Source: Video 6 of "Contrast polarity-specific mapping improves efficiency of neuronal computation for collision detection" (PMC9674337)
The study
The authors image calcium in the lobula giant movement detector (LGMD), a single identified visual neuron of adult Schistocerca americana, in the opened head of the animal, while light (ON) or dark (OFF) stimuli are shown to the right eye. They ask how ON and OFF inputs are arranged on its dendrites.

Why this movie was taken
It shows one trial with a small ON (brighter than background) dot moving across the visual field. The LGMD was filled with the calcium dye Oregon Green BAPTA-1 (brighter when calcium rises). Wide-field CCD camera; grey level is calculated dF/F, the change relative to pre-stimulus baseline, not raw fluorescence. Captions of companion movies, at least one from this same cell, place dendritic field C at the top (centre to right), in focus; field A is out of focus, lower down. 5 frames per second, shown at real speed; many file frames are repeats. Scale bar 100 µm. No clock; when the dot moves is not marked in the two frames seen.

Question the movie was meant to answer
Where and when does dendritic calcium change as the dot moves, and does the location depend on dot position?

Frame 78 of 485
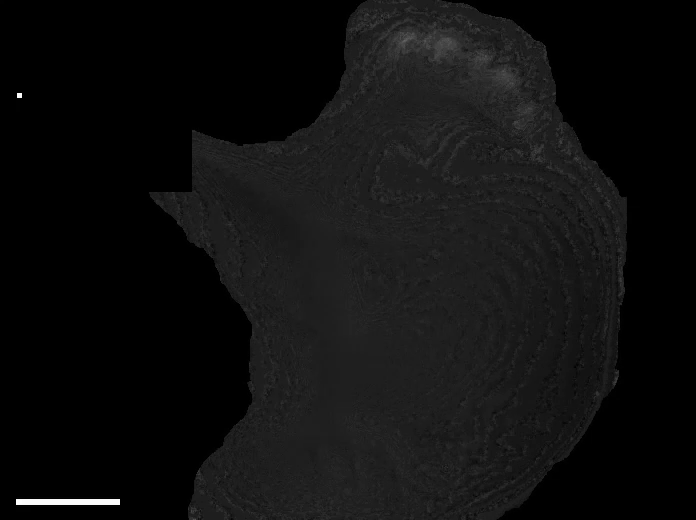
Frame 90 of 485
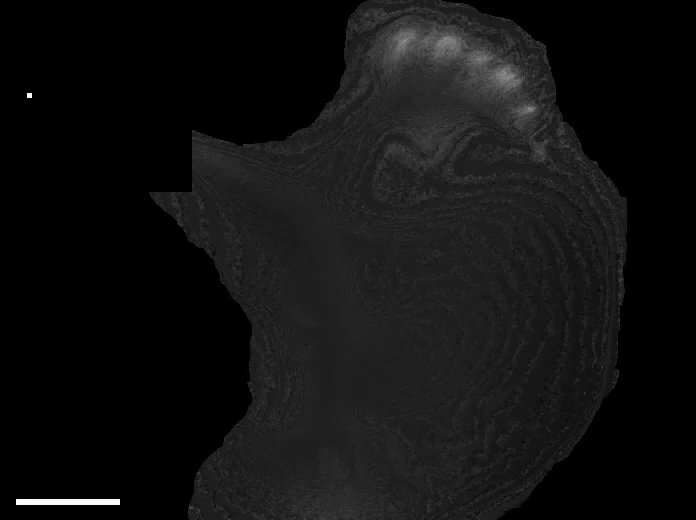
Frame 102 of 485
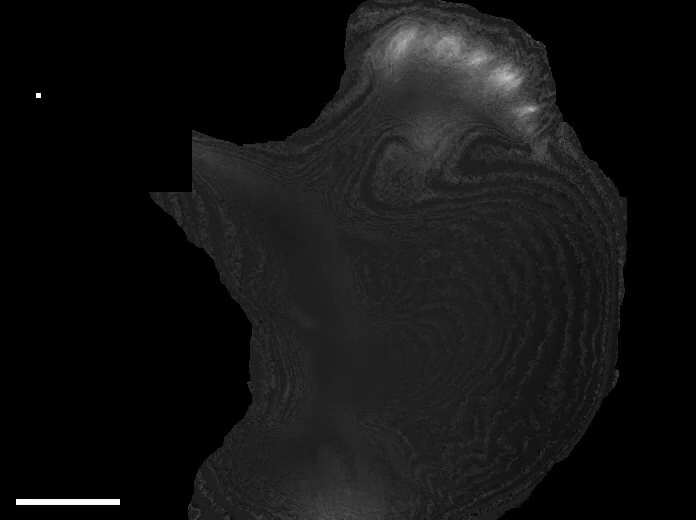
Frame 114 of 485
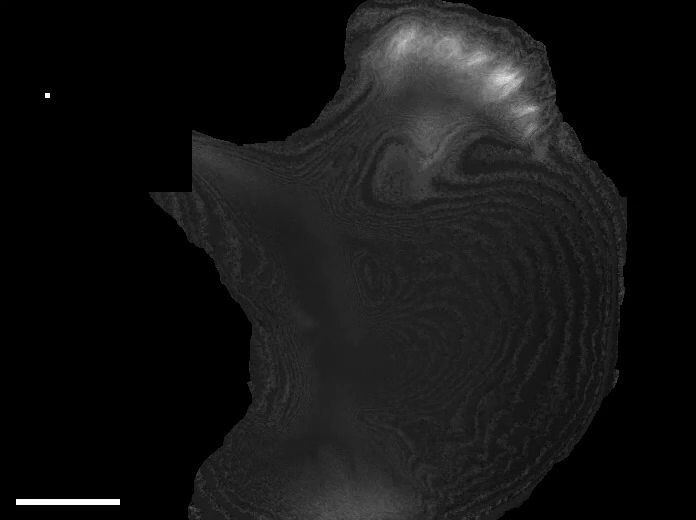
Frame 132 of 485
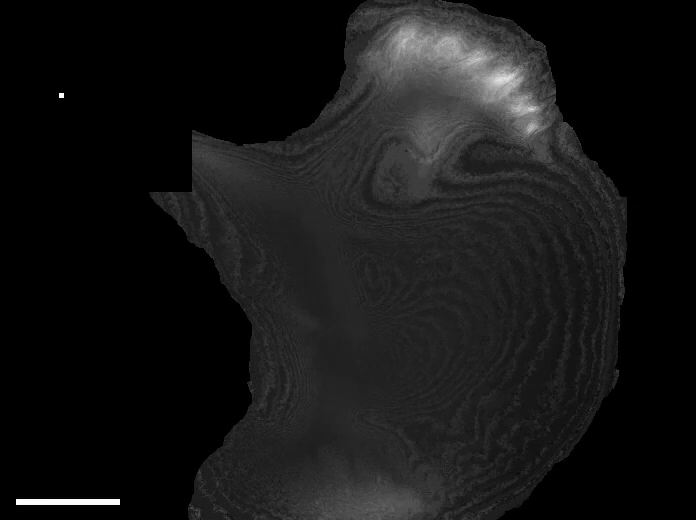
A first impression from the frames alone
A small bright dot drives a calcium rise across most of field C's arc almost at once. Seen: within one camera image (0.2 s) of the dot's marker appearing, about five separated patches are active along roughly 140 µm. They then strengthen in place while the dot moves steadily. Known: fields B and C were classically assigned feedforward inhibition, while mapped excitation was placed on field A. Inference: field C receives ON-driven excitation that converges broadly, so one small stimulus reaches many branches. The sudden appearance of the dot, rather than its motion, could have triggered the start. Spread of depolarization into passively recruited branches is another route.

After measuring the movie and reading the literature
Bright dot activates nearly a whole dendritic field
When a small bright dot crosses a grasshopper's view, calcium rises almost at once across most of one dendritic branch system of its collision-detecting neuron, which is the result the source paper itself reports and plots.

The lobula giant movement detector collects visual input on three dendritic fields. Field A maps the eye point by point. The first reader saw a small bright dot light most of field C at once and inferred broadly converging bright-driven excitation.

What is untested comes first. No movie here shows stationary flashes, nicotinic block during a dot, or block of field A alone, and the camera runs at 5 Hz. The movies show where calcium rises, not which synapses cause it.

The observation holds, in one trial of one cell. One image after the marker appears, 5 of 5 sites have stepped up by 28 to 56 baseline standard deviations without saturation. They span 146 um, and 92% of responding field C pixels are active. The same measurement finds a wave where there is one: field A fills over more than three seconds.

Some results go against strict synchrony. Half-rise times run left to right over 0.23 s, and a sixth site is weak at first and reaches half-rise 0.5 to 0.7 s late. The field's centre of mass correlates 0.95 with dot position, although it moves only 14 um against 66 um in field A. The latency is also unsafe: Video 7 draws the dot three images earlier on the same track, so the delay after entry could be 0.2 or about 0.8 s.

Broad recruitment recurs in 3 of 3 other movies. By the 10%-of-peak measure, single-image onset is confined to the main movie among three dot movies: the bright dot in Video 7 takes about 0.6 s, the dark dot in Video 5 about 0.8 s and in left-to-right order. In Video 3 a bright loom takes field C from 0 to 100% in two images.

The interpretation is supported chiefly by the source paper. It says all field C subregions activate simultaneously, cites this movie, and plots it in Figure 4F with statistics in 4G-I. It names Video 6 as the least random animal and attributes the position dependence to spreading activation. Acetylcholine acts only on exposed field C branches, and nicotinic block there removes most of the loom response, though the blocker also reached dorsal field A. Passive spread remains a possible contributor.

Verdict: real, correctly read in outline, and already the paper's main result. What is left is a weak ordered lag seen in two trials, largely covered by the paper's own remark.

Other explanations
1. Passive spread of depolarisation from one input site. For: calcium need not mark a synapse; dF/F depends on pre- and postsynaptic properties; small ordered lag. Against: ACh response stayed in exposed branches; separated patches rise together. About 5-7% as main cause; a contribution is not excluded.
2. Sudden appearance of the dot, not motion, triggers onset. For: marker first appears away from the inset edge in Videos 5 and 6. Against: in Video 7 the dot enters at the edge and still recruits all field C. Cannot tell for onset; it would not alter the mapping conclusion. The lab's 2018 study used a square that appeared first and moved later; I did not find the dot's appearance schedule in the source passages read.
3. Drift, display scaling or scatter. Against: one-image step, fixed patches, quiet baseline, no saturation at sites. Contour ridges elsewhere look like dF/F artefact (by eye). Under 2%.
4. Coarse hidden order in field C. For: the ordered lags, late sixth site and position correlation above; left-to-right order in both Videos 5 and 6. Against: 14 um shift; no clear order in Video 7; the paper calls this the least random animal and attributes its correlation to spread of activation. About 5%.

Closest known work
PMC9674337 (source, opened): same result, same movie, with statistics; it does not give per-patch onsets for this trial, which is all that is left and is not a new finding. PMC5997271 (Zhu 2018, passages opened): field A, staggered retinotopic loom responses and broad activation by translating squares; not ON/field C. PMC5947989 (Dewell and Gabbiani 2018, passages opened): field A retinotopic, other fields described as non-retinotopic inhibition. PMC11592146 (2024 model, passages opened): restates ON excitation of field C. PMC5075876 (abstract only): synaptic reconstruction of LGMD inputs.

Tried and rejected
Noise: rejected by 28-56 SD steps. Saturation: none at sites. Retinotopic wave in field C: not supported given the 14 um shift against 66 um in A, though the 0.95 correlation with dot position went the other way. Exact latency from the inset: rejected. Video 5 field C shift of 23 um not relied on, since at image 14 its signal is still near baseline. Video 7 raw image wobbles about 1 px, too little for its 40-100% field C rises. My earlier '+/-60 ms' lag by cross-correlation is replaced by the crossing times in a check, which show a 0.23 s half-rise gradient.

